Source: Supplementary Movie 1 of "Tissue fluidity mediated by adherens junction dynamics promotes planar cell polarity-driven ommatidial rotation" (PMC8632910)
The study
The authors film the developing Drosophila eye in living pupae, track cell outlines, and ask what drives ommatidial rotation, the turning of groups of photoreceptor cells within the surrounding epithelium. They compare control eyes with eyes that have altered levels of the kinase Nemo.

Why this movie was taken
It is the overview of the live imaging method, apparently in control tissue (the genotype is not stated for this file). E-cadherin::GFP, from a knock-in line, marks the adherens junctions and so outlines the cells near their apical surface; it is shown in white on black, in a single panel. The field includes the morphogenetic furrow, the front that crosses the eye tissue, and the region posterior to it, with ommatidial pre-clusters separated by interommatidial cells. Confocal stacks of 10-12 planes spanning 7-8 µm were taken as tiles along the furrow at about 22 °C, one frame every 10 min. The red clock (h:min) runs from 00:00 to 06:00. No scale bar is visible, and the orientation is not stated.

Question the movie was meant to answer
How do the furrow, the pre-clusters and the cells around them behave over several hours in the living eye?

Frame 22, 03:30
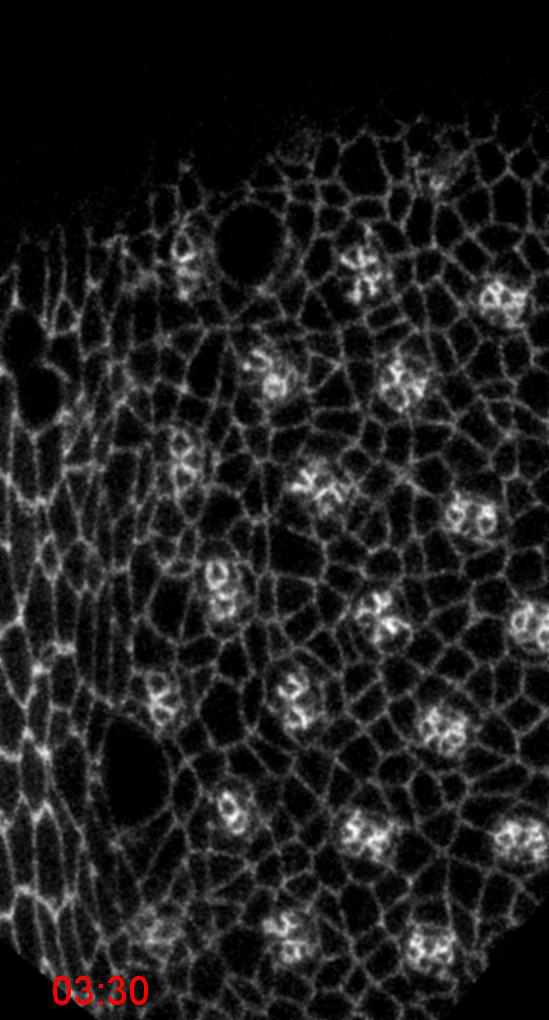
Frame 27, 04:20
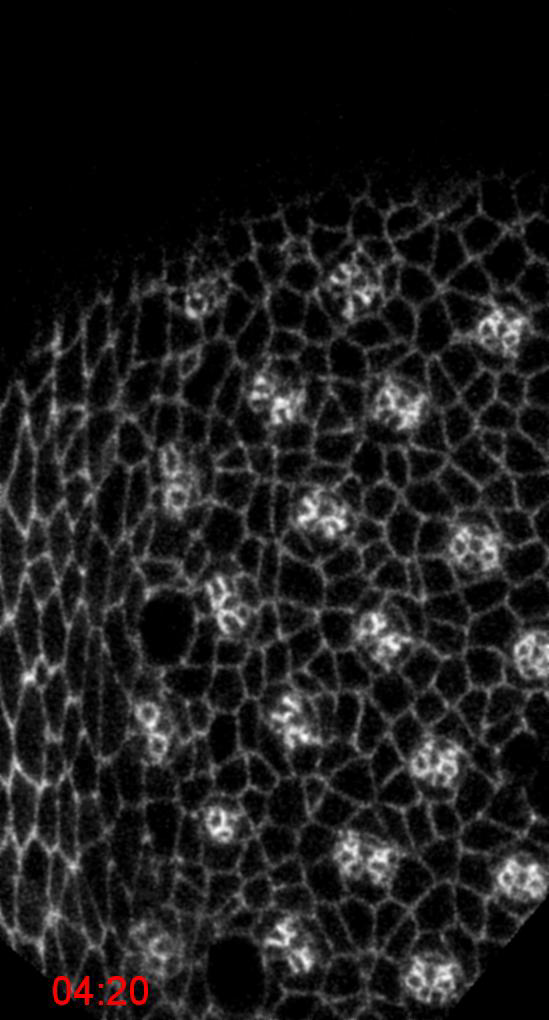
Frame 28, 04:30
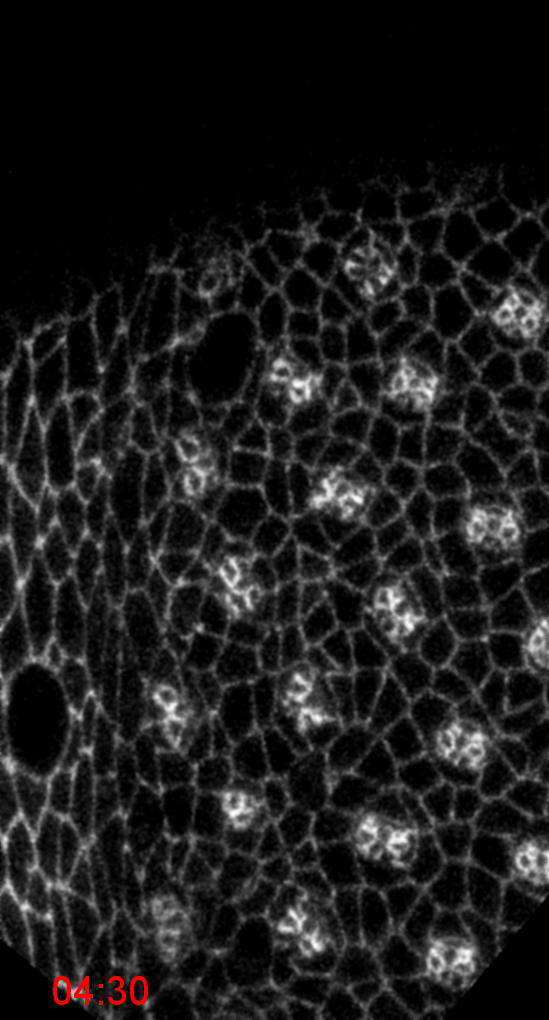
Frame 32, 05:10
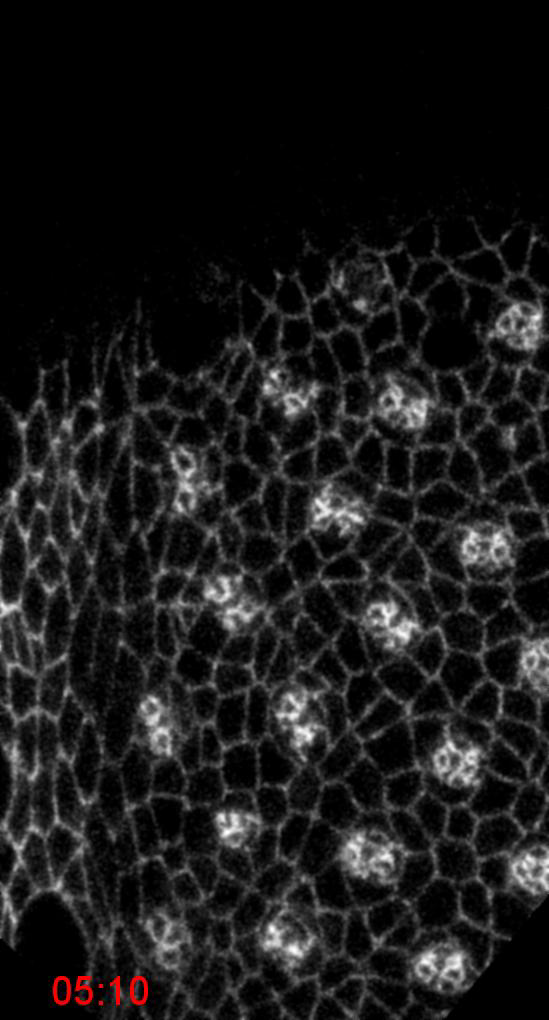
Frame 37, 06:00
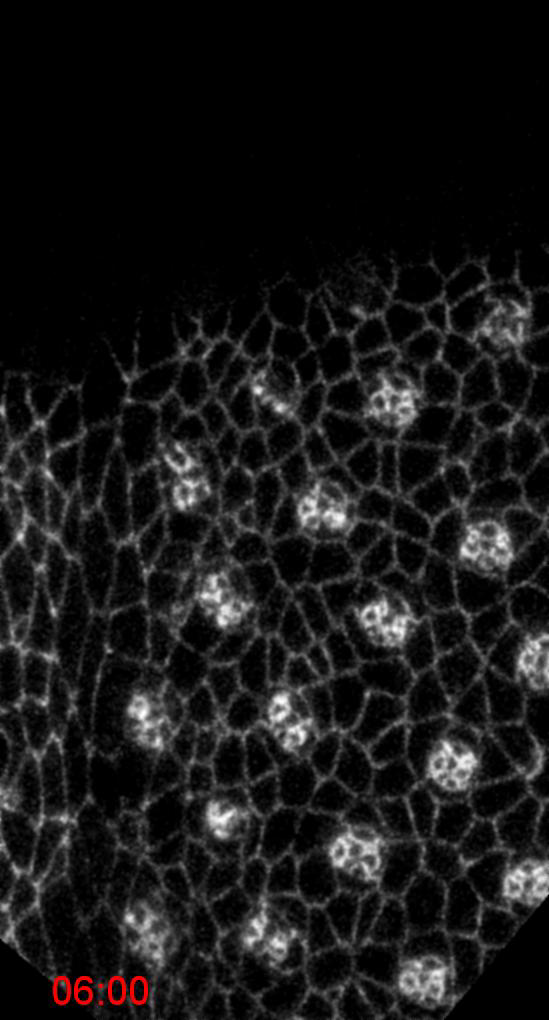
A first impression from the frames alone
The front stalls and leaves a cluster-free strip of elongated, dim-edged cells. Seen: no new ordered column replaces the youngest one in the last three hours, and the band of tiny apices becomes indistinct. From about 05:10, long narrow cells with weak E-cadherin edges, aligned parallel to the front, lie where tiny apices and new knots were seen early on. Established: a progressing furrow normally constricts apices and adds columns. Inference: the furrow may be ending at the anterior limit of the eye field, with constriction relaxing into stretched cells. Photodamage or loss of focus could look similar.

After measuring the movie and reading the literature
The eye's patterning wave stops, leaving bare strip
In one movie of a living fly pupal eye, the wave that lays down columns of light-sensing clusters adds no lasting column for six hours and leaves a strip of stretched cells with faint outlines, probably because it has reached the front edge of the eye.

A wave called the morphogenetic furrow crosses the fly eye from back to front and lays down columns of photoreceptor clusters. The first reader thought that here it stalls and leaves a bare strip. In this one field that is correct, and the stall starts earlier than stated. Why it stalls could not be tested: there is no fate marker, unimaged sibling, depth data or wider field.

Three of three scored members of the youngest final column were already present in the first frame. They mature, but no lasting cluster forms ahead of them at the three sites scored in six hours. The edge of the bright anterior cells recedes about one column step by 03:20 and then stays roughly in place.

Between them lies a strip whose mean E-cadherin signal falls from 55 to 19. Clusters meanwhile brighten, so bleaching is not the cause. The anterior cells also dim after 03:00, though less, so a change of depth may contribute. Long cells parallel to the front are plain by eye, but my shape measurements did not show a rise in elongation, and alignment was present from the start. Relaxation of constriction therefore remains an inference.

At one of three sites where a next column would form, a rosette of small cells is visible from about 00:40 to 03:10 and gone by 03:50. A second site has a weaker knot and brightens again late for an unknown reason; the third has none. Pooled over sites, the brightness test does not support loss of a whole column. In Movie 2 one rosette ahead of the tracked cluster is also lost, but that crop may not be an independent eye. The mutant movies do not show the front.

The likely cause is ordinary: the furrow is reaching its end. The pupae were mounted to view the anterior/dorsal side where it is still active, the overview places such a field at the eye's edge, and a review has the furrow reach the border half-way through the first pupal day. Light damage is the main rival; continued apparent divisions and maturation argue against it without excluding it.

The paper calls this an active furrow making two new rows and, in the passages read, does not mention the halt. Earlier live imaging opened here studied the moving furrow away from the margin. What remains is a live view of an expected event, and a one-site lead on a dissolving last cluster that needs Atonal or Senseless reporters, cell tracking and unimaged siblings.

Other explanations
1. Phototoxic or mounting arrest: 15%. For: repeated imaging at ~22 C; Movie 2 had the same treatment, so its similarity does not exclude this. Against: large round, apparently mitotic cells continue late (frames 26, 30-32, 36) and clusters mature.
2. Slow furrow with the next column after 6 h: 10%. Against: knot a is lost and the edge is stationary. The 35-150 min per column in the review is larval and not matched for temperature.
3. Focus or a local groove explaining the whole finding: 5%; as a contributor to the dimness it is quite possible. For: the top of the field leaves the stack from about frame 17, anterior cells also dim late, no z data. Against: the strip lies between sharp tissue on both sides, with thin edges still resolved. Focus cannot easily hide clusters as bright as c0 while leaving thin edges visible.
4. Bleaching: <3%. The right region's 99th percentile rises 160 to 196 and c0 brightens.
5. For knot a only: delamination, absorption into c1/c0, or a chance rosette of furrow cells that was never a precluster. None excluded; its cells were not tracked.

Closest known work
Nearest: PMC10117938 (review; opened, passages read): the furrow repeats its cycle until the eye/antenna border half-way through the first pupal day. Same end point. Left as new: a live view of a front that halts with a dim strip, in one eye.
PMC8863370 (Gallagher et al., eLife 2022; opened, passages read): live E-cadherin imaging of an advancing furrow ex vivo, half-way between margin and equator; not the terminal edge.
PMC3485281 (Hairy and furrow progression) and PMC11032433 (Wg, eye versus head fate): search abstracts only, not opened.
PMC8632910: source, opened.

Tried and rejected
Watershed area, aspect ratio and orientation as proof of relaxation: aspect ratio did not rise, orientation was already aligned early, area noisy. Pooled lattice/off-lattice brightness ratio for an aborted column: 0.88-1.33 with no clean rise and fall, and again 1.2-1.3 late from site c; it does not support a column-wide abortion. Template matching of Movie 2 to Movie 1: best 0.63 against 0.98 for an overlay-free positive control; best positions clustered in one place, so identity is neither shown nor excluded (a check gave 0.435; a check returned nothing). Bleaching and saturation rejected.

